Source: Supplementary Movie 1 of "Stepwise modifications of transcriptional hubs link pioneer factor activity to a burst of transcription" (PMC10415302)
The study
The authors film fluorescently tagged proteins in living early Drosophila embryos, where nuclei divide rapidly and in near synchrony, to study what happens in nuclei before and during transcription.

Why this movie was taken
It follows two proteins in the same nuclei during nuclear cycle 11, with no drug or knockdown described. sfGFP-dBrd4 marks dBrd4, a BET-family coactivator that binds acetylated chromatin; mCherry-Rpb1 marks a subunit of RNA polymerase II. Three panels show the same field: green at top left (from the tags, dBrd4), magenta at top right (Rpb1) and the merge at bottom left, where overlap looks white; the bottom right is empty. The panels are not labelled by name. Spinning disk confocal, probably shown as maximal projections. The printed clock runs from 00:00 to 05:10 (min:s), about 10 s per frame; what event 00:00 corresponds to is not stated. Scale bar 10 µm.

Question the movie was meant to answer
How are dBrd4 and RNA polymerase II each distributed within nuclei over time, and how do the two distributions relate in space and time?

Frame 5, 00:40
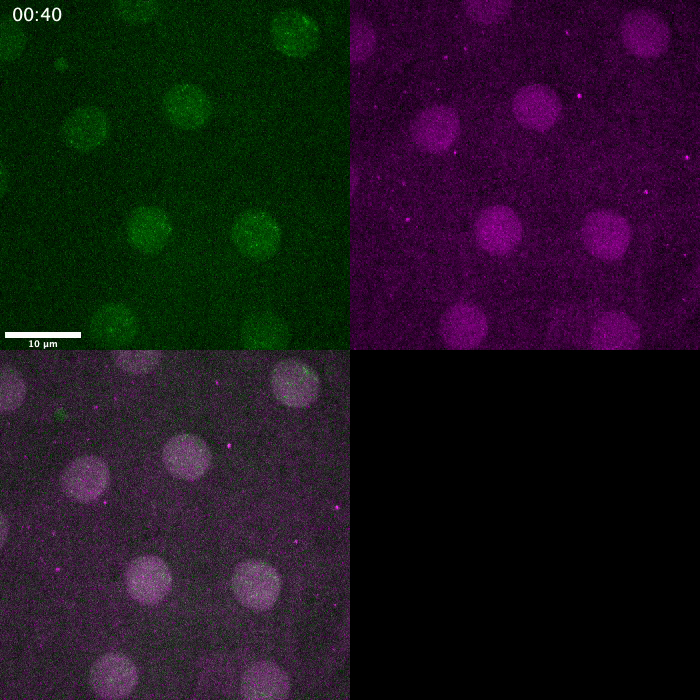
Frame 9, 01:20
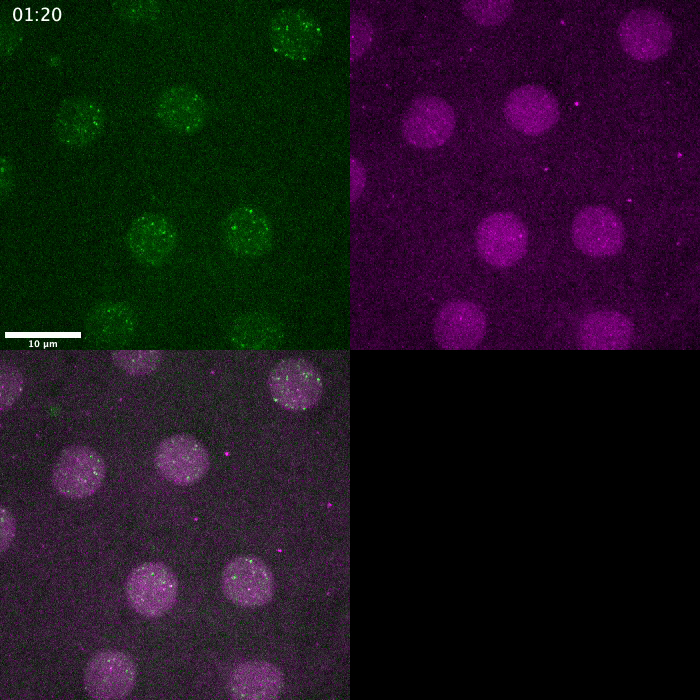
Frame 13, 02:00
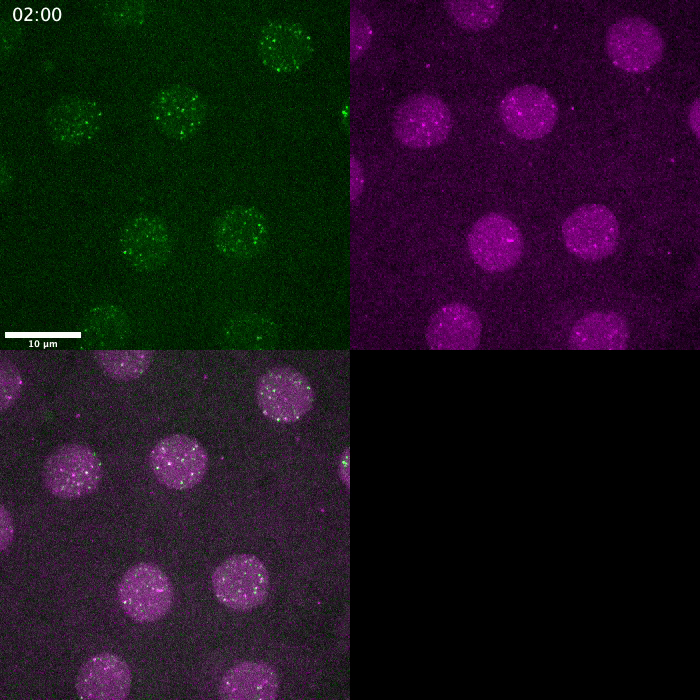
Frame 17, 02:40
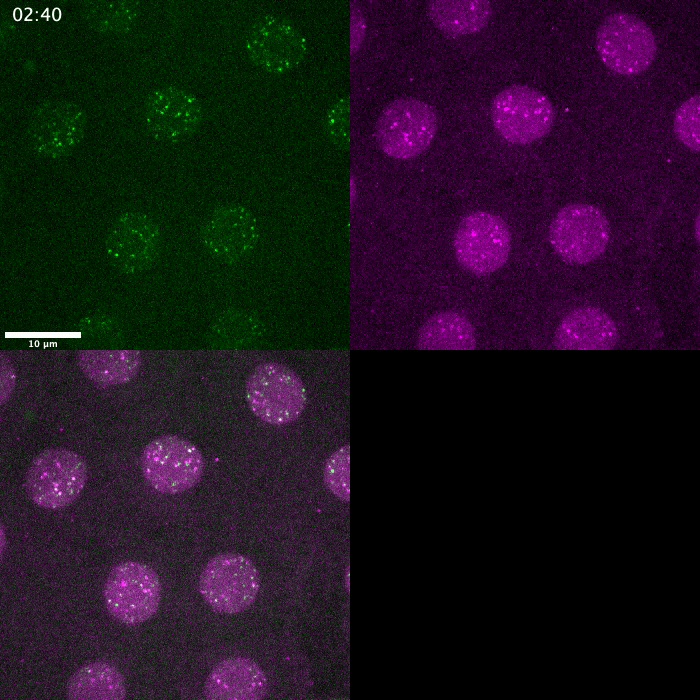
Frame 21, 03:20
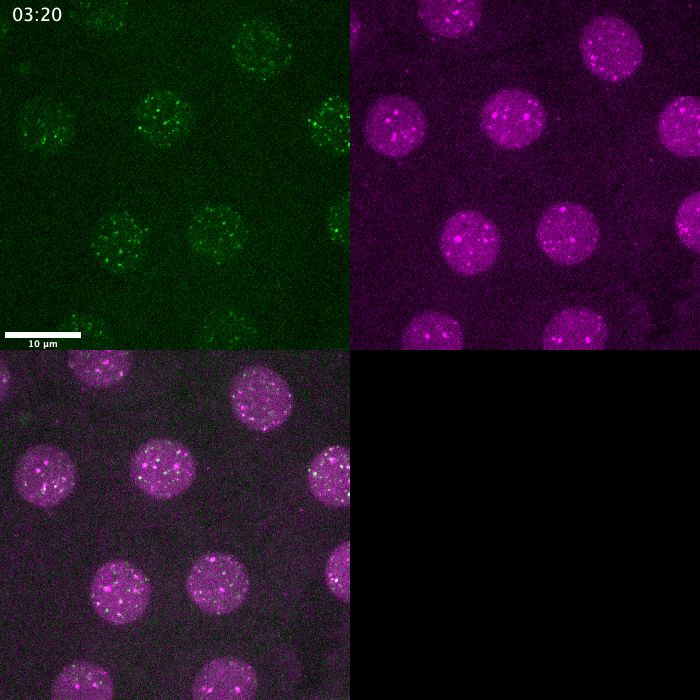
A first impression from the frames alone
A large polymerase cluster starts early with little dBrd4. Frames: this Rpb1 spot recurs from about 01:20 and is bright and elongated by 02:00-02:10, before other nuclei have an obvious large cluster, and it is mostly Rpb1 with little dBrd4. Inference: polymerase can seed a major cluster without a strong dBrd4 hub, so dBrd4-dependent and locus-specific routes may coexist in one nucleus.

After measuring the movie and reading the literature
Early polymerase spot is probably an ordinary cluster
In one of eight fly-embryo nuclei a polymerase spot lights up slightly early, but it starts with about as much dBrd4 as ordinary small spots and then breaks up, while the 12 lasting large clusters appear elsewhere, usually start poorer in dBrd4, and are probably the histone-gene bodies already known to form without dBrd4.

Early fly nuclei make two kinds of polymerase cluster: many short-lived small ones at ordinary genes, and one or two large lasting ones at the histone genes. The first reader saw one spot brighten early, judged it poor in dBrd4, and proposed a dBrd4-independent start for a major cluster.

Some tests cannot be run here. No locus is labelled, depth is lost in projection, dBrd4 is not removed, and there is no second movie.

The spot is real, in one of eight nuclei. It appears at 01:20, gains a neighbour at 01:30, and the two merge into an elongated body at 02:00-02:10. Its lead over other nuclei is 20-40 s, and it is not the brightest at 01:40.

Two parts of the description do not hold. It is not the start of a lasting cluster: it breaks up by about 02:50, while the cluster that persists arises on the other side of the nucleus. And it is not clearly poor in dBrd4 at the start: dBrd4 at the Rpb1 peak is at the 91st-99th percentile at 01:20-01:50, typical of small clusters. A bright dBrd4 focus lies within about 3 pixels at 01:10. This approaches the reader's refuting condition without meeting it firmly: the position null gives p=0.02 for that frame, but 0.07 over 01:10-01:50 and 0.11 without it. dBrd4 then falls to background while Rpb1 peaks, as the paper shows for small clusters in cycle 11.

The general idea survives for other clusters. The 12 lasting large clusters start with less dBrd4 than 52 small ones (percentile 63 against 82, p=0.0001; 12 of 12 below the small median; 8 of 8 nuclei). Matched for distance from the nuclear edge it is 11 of 12 and 7 of 8; with a wider window 9 of 12 and 6 of 8, p=0.03. So they are poorer in dBrd4, not free of it. That they are histone locus bodies is inferred, and one paper found these bodies not clearly distinguishable in cycle 11, while the source group reports them there. That such bodies form without dBrd4 was shown by the source paper in cycle 12, by sequestration and JQ1.

So the early spot is most likely one or two ordinary loci (about 75%), and the two-route conclusion is already in the source paper. What is left is a small count from one unperturbed embryo. A useful check would label the histone locus and measure dBrd4 there in z-stacks before Rpb1 appears.

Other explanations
Early histone locus body (about 15%): for, bright, two spots that could be homologous loci. Against, it breaks up while another cluster becomes the lasting one; HLBs should persist and grow; its early 2-px dBrd4 is above all 12 large tracks, though not with the 4-px window.
Non-histone cluster that needs no dBrd4 (about 6%): for, chance overlap with dBrd4 not excluded (p 0.07-0.11), only one dBrd4-poor phase visible. Against, dBrd4 at the 91st-99th percentile at the Rpb1 pixel in f9-12; non-HLB clusters are lost on dBrd4 sequestration or JQ1 in cycle 12.
Projection or display artefact (about 4%): for, two spots add when they merge. Against, seen in 6 successive frames at z 6-7.6.

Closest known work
PMC10415302 (source, opened), nearest: same proteins, dBrd4-independent HLB clusters and dBrd4-dependent small ones, by perturbation in cycle 12. Left as new: only a per-cluster count in unperturbed cycle 11 (12 vs 52 tracks, one embryo).
PMC9667882 (opened): in nc11 small clusters emerge around 2 min and decline; HLB clusters become apparent near that peak and persist. Same timing; passages read concern RNAPII, not dBrd4.
PMC12754778 (opened): in NC12 dominant Brd4 clusters at HLBs become apparent in late S phase, after minor ones. Same order, different cycle. Against: in NC13 it describes Brd4 re-emerging at 2 min, followed by RNAPII recruitment to HLBs.
PMC13004947 (opened): HLBs first seen at nc12 and not clearly distinguishable in nc11, which goes against naming the large clusters here HLBs; HLBs survive triptolide.

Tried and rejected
Early pair as seed of the lasting cluster: rejected by tracking and by eye. Automatic tracks of the early spot end at f20 or f28 depending on threshold, so late links are not trusted. Bleaching, saturation, repeated frames checked. Edge distance, window size, size cutoff and pairing by nucleus checked for the large-small comparison; wider windows weaken it. Only 1 large track starts by f11, so no early-start comparison is possible (p=0.2). A check failed (module missing). A strict normalised cutoff missed the spot before f12; a band-pass measure finds it at f9. Two source figures were opened before pixel work was complete; the measures do not use them.

